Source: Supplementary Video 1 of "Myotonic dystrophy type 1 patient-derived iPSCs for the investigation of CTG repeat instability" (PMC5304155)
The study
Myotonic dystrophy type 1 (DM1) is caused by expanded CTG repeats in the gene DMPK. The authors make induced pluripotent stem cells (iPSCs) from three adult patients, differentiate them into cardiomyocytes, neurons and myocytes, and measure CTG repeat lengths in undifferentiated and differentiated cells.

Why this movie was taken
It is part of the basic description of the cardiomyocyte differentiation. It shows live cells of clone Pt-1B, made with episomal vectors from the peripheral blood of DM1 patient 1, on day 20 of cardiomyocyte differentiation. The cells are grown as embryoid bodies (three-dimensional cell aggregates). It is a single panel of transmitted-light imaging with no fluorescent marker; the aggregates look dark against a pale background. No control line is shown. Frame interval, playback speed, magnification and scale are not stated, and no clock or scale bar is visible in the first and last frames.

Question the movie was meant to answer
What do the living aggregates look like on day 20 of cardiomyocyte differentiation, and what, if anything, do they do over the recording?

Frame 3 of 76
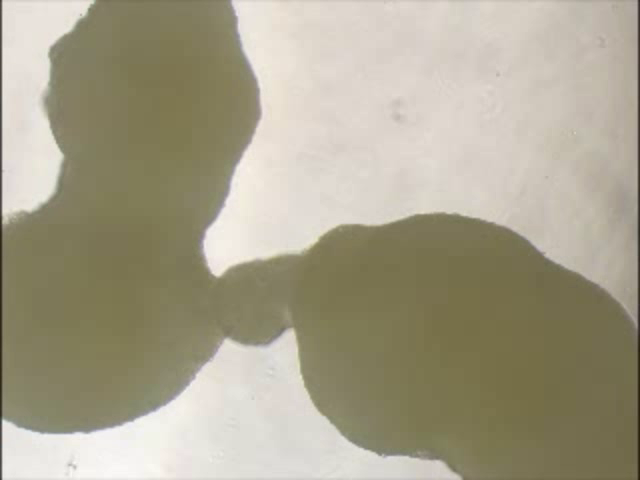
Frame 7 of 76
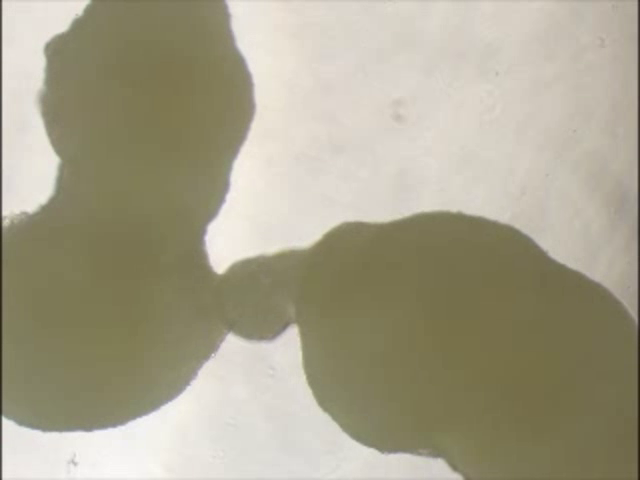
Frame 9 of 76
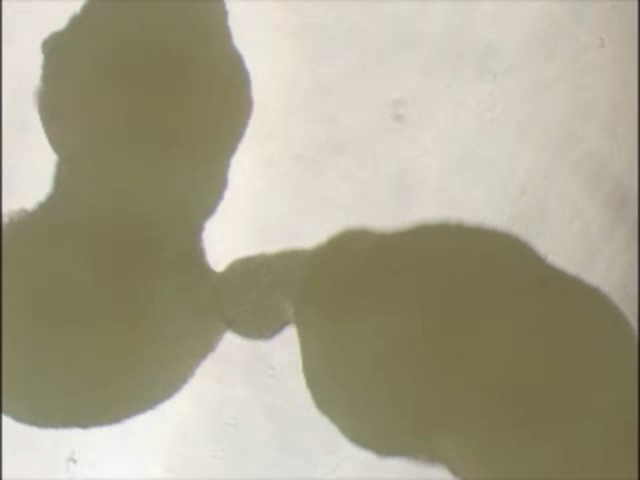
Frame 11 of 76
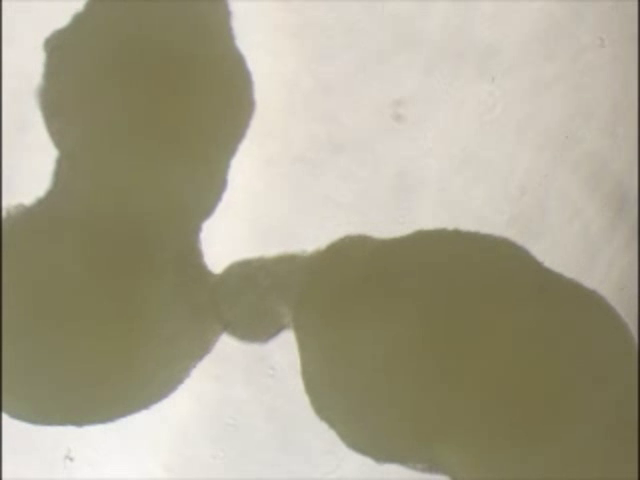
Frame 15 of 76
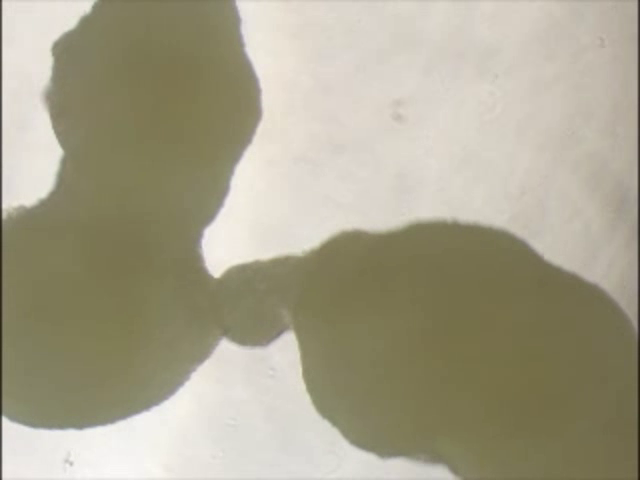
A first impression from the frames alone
The resting and contracted positions shift together, so the aggregate migrates while the stroke stays constant. Seen: resting levels (frames 3, 26, 49, 72) step toward the far lobe's end. The lowest positions in successive beats (frames 11, 35, 59-60) step the same way by about the same amount, so the stroke hardly changes. Part of each shift appears during the slow settling after the beat (for example frames 17-26 and 41-47). The waisted body's base shifts similarly, while most background specks stay fixed. Inference: the whole aggregate is translated each cycle, like a crawler with fast and slow strokes and direction-dependent friction on the dish. Progressive loss of relaxation would change the stroke instead. The notes report the resting shift but not the matching shift of the contracted position.

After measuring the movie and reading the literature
A beating heart-cell clump drifts without changing stroke
In one movie of one clump of patient-derived heart cells, the resting outline shifts as an unchanged shape by about 2.5 pixels in each of three heartbeats while the stroke shows no steady change, but whether beating causes the shift cannot be told.

What would settle the cause, blocking or pacing the beat against a verified mark on the dish, cannot be done with this file. The shift is seen; crawling is untested.

The movie shows one group of joined embryoid bodies of DM1 patient-derived cardiomyocytes beating three times. The first reader proposed that resting and contracted positions shift together, so the aggregate migrates while its stroke is unchanged.

The observation holds where it was made. In 3 of 3 steps the whole resting outline translates, by 2.3, 2.8 and 2.4 px mostly upward, with residuals of 0.2-0.4 px and no scale change; the upper lobe, bridge and large mass travel nearly the same total. Imposed shifts were recovered. At the large mass's top the contracted extreme moves likewise, leaving a stroke of 15.7, 15.8 and 15.3 px. Elsewhere the stroke is noisier: only 6 of 18 margins agree within 5%, and 12 within 10%, without a common trend. The contracted outline does not superimpose cleanly (residual 0.6-1.5 px), perhaps because duplicated frames sample the stroke coarsely. A progressive failure to relax is not supported.

The slow settling is not shared: in late rest the large mass keeps rising while the two left bodies are nearly still vertically.

The background cuts both ways. Of 20 trackable spots, 12 are fixed, 4 move and 4 are unclear. Fixed spots rule out camera shake and speak against dish movement, unless they are dust in the optics. The 4 moving specks sway with the beat and end up and right, as the tissue does, but by unequal amounts. They may show a flow that carries the aggregate, or medium that the aggregate drags.

The large mass blurs at each stroke, and the EBs were collected with medium and centrifuged, so I infer loose support. A fixed step per beat and a constant drift under a periodic beat give the same shift at matched phases. Late-rest velocities do not decide, since relaxation continues and the codec seems to freeze weak detail. I put passive transport at about 55% and self-propulsion at about 33%.

The paper cites the video only for a heartbeat; Fig. 1D is a still of this field, and Fig. 2 and the supplement hold no motion data. The nearest opened work immobilises cardiac organoids before tracking them; scaffolded biohybrid walkers already turn contraction into travel. What is left as new is one measured shift of one unscaffolded aggregate. The practical lesson is to correct for whole-body translation before reading a shifted resting level as a diastolic defect. With no control line, nothing here bears on myotonic dystrophy.

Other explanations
1. Beat-driven self-propulsion (ratcheting on the dish, or streaming of the medium): about 33%. For: similar step in 3 of 3 beats; two left bodies nearly still vertically in late rest; 4 of 4 moving specks sway with the beat, so the tissue stirs its medium; 12 of 20 spots fixed; irregular body with out-of-plane motion. Against: no paused, blocked or paced interval; no dish contact visible; late-rest velocity averaged over the large mass and the left bodies (about 0.07-0.13 px/frame up) brackets the mean drift of 0.10, as steady drift plus symmetric relaxation predicts. Direction-dependent friction is unmeasured.

2. Slow relaxation still under way, with no long-run travel: about 10%. For: only three beats; large mass still rising at the end of each rest; some margins' strokes vary 10-18%. Against: all parts end displaced the same way by about 7 px and the step does not shrink (2.3, 2.8, 2.4).

3. Progressive incomplete relaxation: about 1%. It should change stroke in a common direction or the resting shape; neither is seen.

4. Measurement, codec or exposure artefact: about 1%. Each step is 7-12 times its residual, imposed shifts are recovered, fixed marks stay fixed.

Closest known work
Nearest opened: PMC5618030 (passages read): optical beat tracking of human cardiac organoids, suspended in fibrin-gelatin hydrogel 'to immobilize' them. Same: brightfield beating of iPSC aggregates. Differs: whole-body movement is prevented, not measured.
PMC4922542 (passages read): suspension-formed cardiac microtissues put on gelatin coverslips before video edge detection; attached, no drift reported in passages read.
PMC10643565 (passages read): 3D contractility of hydrogel-held clusters; warns that 2D video misleads with shape and orientation.
PMC10964252 (passages read): PIV of cardiac organoids; no net translation in passages read.
PMC12859480 (passages read): corrects well rotation, translation and spheroid shifts between time points in tumour spheroids; same nuisance, not beating.
PMC9417571 (passages read): light-controlled biohybrid walkers, with contact angle and friction affecting walking; same idea of contraction giving travel, but scaffolded.
PMC7844414 (search abstract only): DM1 iPSC-CM electrophysiology.
Left as new: only the measured shift of one unscaffolded cardiac aggregate at unchanged resting shape. Ten searches of open titles and abstracts found no such report.

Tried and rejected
Loss of relaxation: rejected, no common trend in stroke and unchanged resting shape. Growth, shrinkage, rotation between rests: rejected. Camera shake: rejected, 12 of 20 spots fixed. Stage drift alone: weakened, not excluded (fixed marks may be in the optics). My earlier wording that stroke is constant within 4%: holds at the large mass's top (3 of 3 reliable positions), not for all 18 margins. My earlier doubt about 'most specks fixed': withdrawn after the count. Clean rigid shift of the contracted shape: not shown (residual 0.6-1.5 px). Late-rest velocity to separate drift from steps: inconclusive. Fig. 1D as an independent position: fails. Lag matching at 22-25 frames: too coarse to fix the period. Margin at x=600: poor contrast, kept in the count as the outlier.

